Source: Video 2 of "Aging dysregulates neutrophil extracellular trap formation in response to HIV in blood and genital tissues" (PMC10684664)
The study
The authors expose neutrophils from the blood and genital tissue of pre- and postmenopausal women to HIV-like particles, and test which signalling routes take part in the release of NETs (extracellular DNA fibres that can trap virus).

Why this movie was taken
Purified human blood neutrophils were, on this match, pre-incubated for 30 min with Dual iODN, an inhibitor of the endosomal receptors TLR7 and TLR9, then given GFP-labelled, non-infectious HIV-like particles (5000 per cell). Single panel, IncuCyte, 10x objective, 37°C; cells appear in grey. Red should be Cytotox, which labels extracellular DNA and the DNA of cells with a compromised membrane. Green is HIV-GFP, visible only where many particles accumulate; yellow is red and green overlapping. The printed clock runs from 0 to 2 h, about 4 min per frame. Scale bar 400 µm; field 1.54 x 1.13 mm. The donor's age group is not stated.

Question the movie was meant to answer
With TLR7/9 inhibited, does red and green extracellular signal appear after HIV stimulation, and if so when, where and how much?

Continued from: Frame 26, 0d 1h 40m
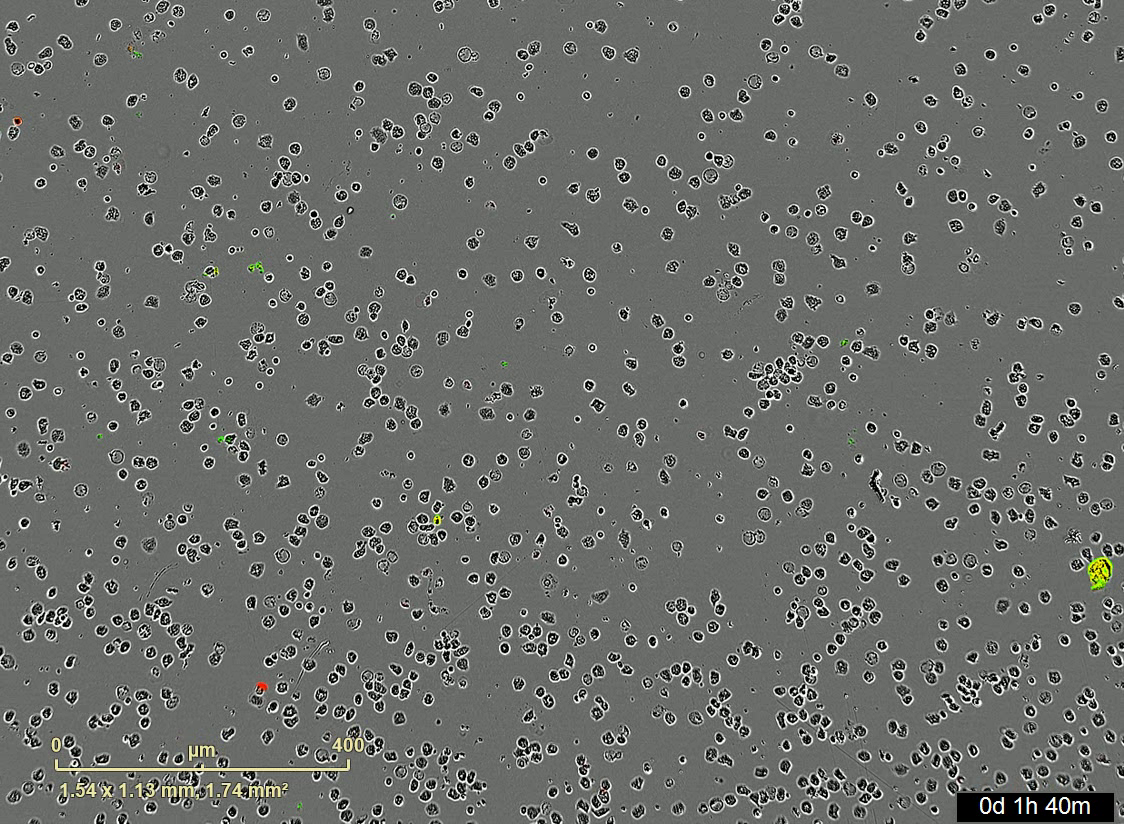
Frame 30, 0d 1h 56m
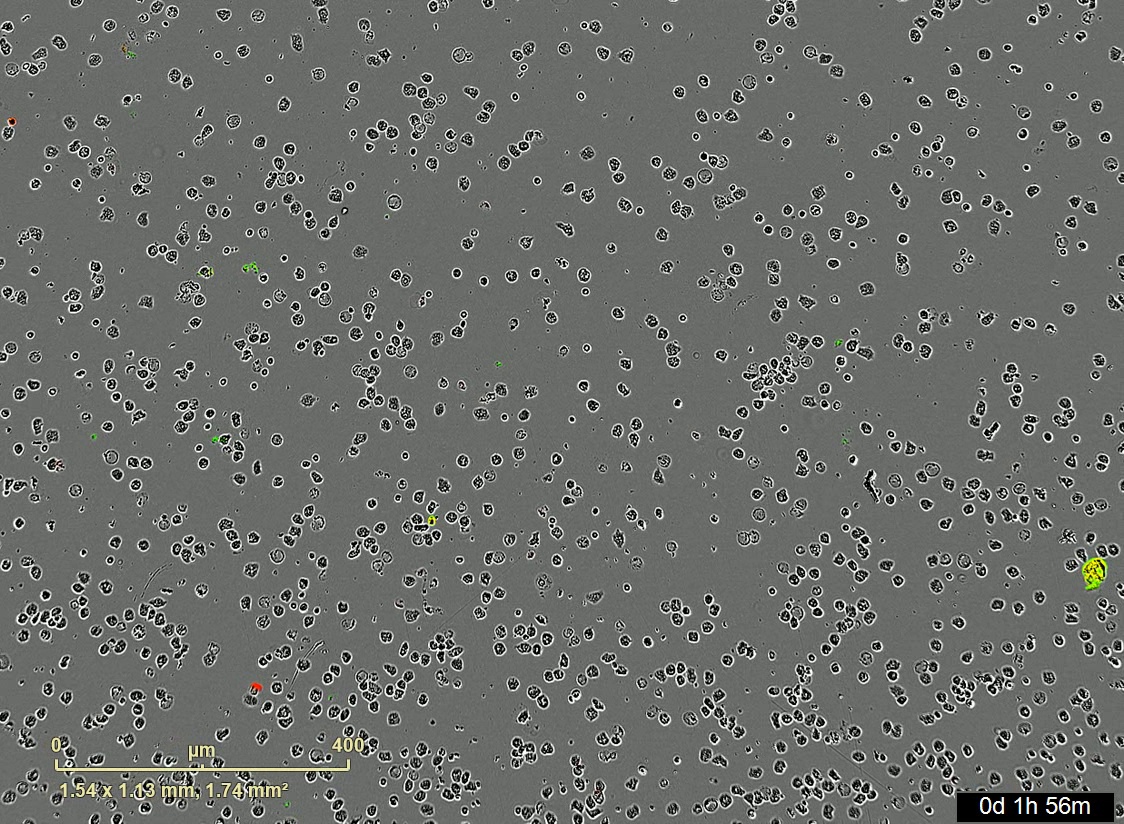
The neutrophils are still alive at 116 minutes but have become markedly still, with no new DNA release. Nearly all keep their neighbours, a typical cell moves about half a micrometre in four minutes, and outlines now change almost as little as those of settled dead bodies. Remodelling has not stopped: below the sparse group, a broad, textured cell has become compact and smoother-edged, without admitting Cytotox. Completed spreading probably explains the quiet. In other work the actin cytoskeleton also becomes dysfunctional as NETosis progresses and cells round up before rupture (PMC6138659), so an early step toward NETs is not excluded; the pale, flat cells have nevertheless stayed sealed for about an hour.

A new HIV-GFP aggregate appeared near a neutrophil at 108 minutes, shifted nearly 20 µm, then came almost to rest, so virus clumps are still settling. It carries no fibre. The aggregates already on two neutrophils persist.

The two established Cytotox bodies, at the field edge and in the lower layer, remain confined, and the large body casts no fibres.

Near the end of the movie, NETs are not evident at this resolution. That fits effective TLR7/9 inhibition, but an unresponsive donor or slower kinetics could look the same.

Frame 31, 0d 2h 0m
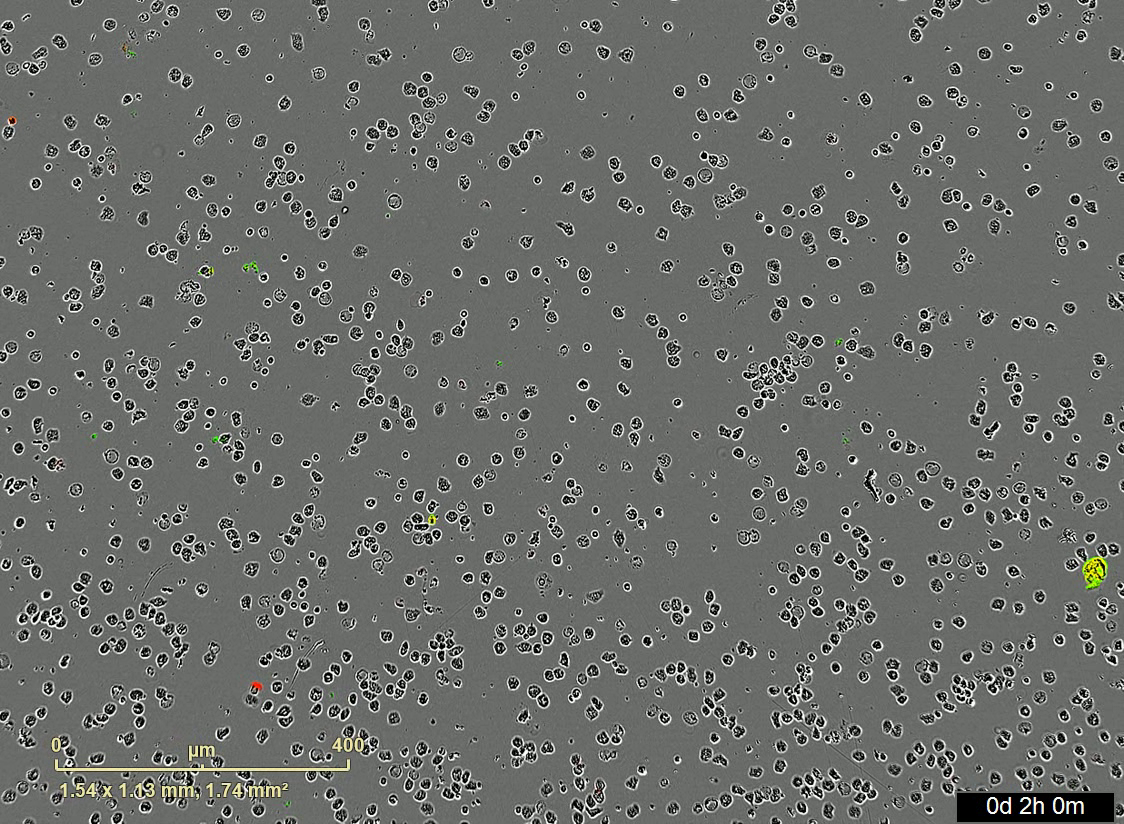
The neutrophils end the two hours adherent, sealed and nearly still, with no visible wave of DNA release. With the slight field shift removed, nearly all keep their neighbours over these four minutes and their outlines barely change. Because some cells were still reshaping within the last quarter of an hour, this looks like a settled, spread population more than one that has died silently, although stillness alone cannot show that every cell is alive.

Two neutrophils still carry HIV-GFP aggregates at their margins, one also over its body, and both exclude Cytotox in their interiors. Contact lasting from about 36 to 56 minutes has therefore not ruptured them.

The established Cytotox bodies stay compact, and the large body carrying both signals casts no fibres. The straight, unlabelled strands gain neither Cytotox nor HIV-GFP, favouring debris over NETs; the bent strand, strongly labelled at the start, remains only as an unlabelled outline.

The movie's answer is therefore a few local signals, mostly drifting or settled material, without clear NETs. Effective TLR7/9 inhibition predicts this, but so would a weakly responding donor, slower kinetics or NETs too fine for a 10x objective; an uninhibited movie from the same donor would help separate these.

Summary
Neutrophils can answer virus by decondensing their chromatin and releasing it as NETs. Endosomal TLRs are one possible trigger; on the file match TLR7 and TLR9 are inhibited here, which leaves TLR8, the RNA sensor that resting human neutrophils were reported to use in place of TLR7 (PMC4726390). Within four minutes the cells changed from compact and round to ruffled or elongated, probably through actin remodelling and adhesion. They stayed beside the same neighbours and excluded Cytotox, and their reshaping wound down until they were nearly still at 2 h. No wave of DNA release appeared.

Cytotox was strongest at the start. About 70 bodies and a bent strand were labelled at 0 min; labelled area fell to about a fifth by 20 min and about 2% by 2 h, while the strand's outline persisted without label.

HIV-GFP arrived as aggregates: one at 4 min, a clump and a ring-like body by 8 min, a large Cytotox-overlapping body at 16 min that lodged among cells by 20 min, and small specks until about 108 min. Two aggregates landed on neutrophils, at about 64 and 84 min, and stayed without admitting Cytotox. None grew fibres.

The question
The movie answers partly. Extracellular signal does appear, but sparsely. Overlapping HIV-GFP and Cytotox sits mainly on one body about 50 µm tall, near a field edge from 20 min to 2 h, and on a small ring-like body from 8 min. Both were in place by 20 min; later arrivals were small, and total Cytotox fell throughout. The 0, 8, 16, 20, 84 and 120 min frames show this. Drift and settling explain these signals better than local NET release: the large body arrived as a blurred disc and then came into focus where no cell had been, although it could contain NET material formed elsewhere. Similar blurred discs sink into focus in the companion TLR8-inhibitor movie, but at 64-112 min. The movie's legend says TLR7/9 inhibition blocks HIV-induced NETs at late time points, and the lack of large late arrivals here is compatible with that. With one field per treatment and no uninhibited movie, it cannot be credited to the inhibitor; slow kinetics or an unresponsive donor would look similar. In other work, even PMA had produced NETs in only 8% of neutrophils at 2 h (PMC10418979).

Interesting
1. Stained DNA is lost early. Between 0 and 20 min the bent strand lost most of its Cytotox but kept its outline, so drift does not explain it. A patch that arrived at 12 min and the large body each lost only about 40% between 20 min and 2 h, so uniform bleaching does not readily explain it either, though display limits could hide some change. Nuclease digestion or dye loss could. Cytotox also fades in the TLR8-inhibitor movie, more slowly, so the fading is not unique to TLR7/9 inhibition. I am confident of the fading, not of its cause; labelled free DNA with and without a nuclease inhibitor, and fewer exposures, would help.

2. The cells grow still, and some become pale, round and broad, yet exclude Cytotox. Completed spreading is likeliest, and cells in the TLR8-inhibitor movie also quieten, but flattening followed by nuclear swelling precedes NET release in other work (PMC10418979). A permeant nuclear dye, citrullinated histone staining and longer imaging would separate these. I am confident of the slowing, moderately of its meaning.

3. Neutrophils hold small HIV-GFP aggregates for about 36-56 min without rupturing, one with signal over its body. This may be binding or phagocytosis instead of NET release; two examples give low confidence. Optical sections, a membrane dye and a block of uptake would test it.

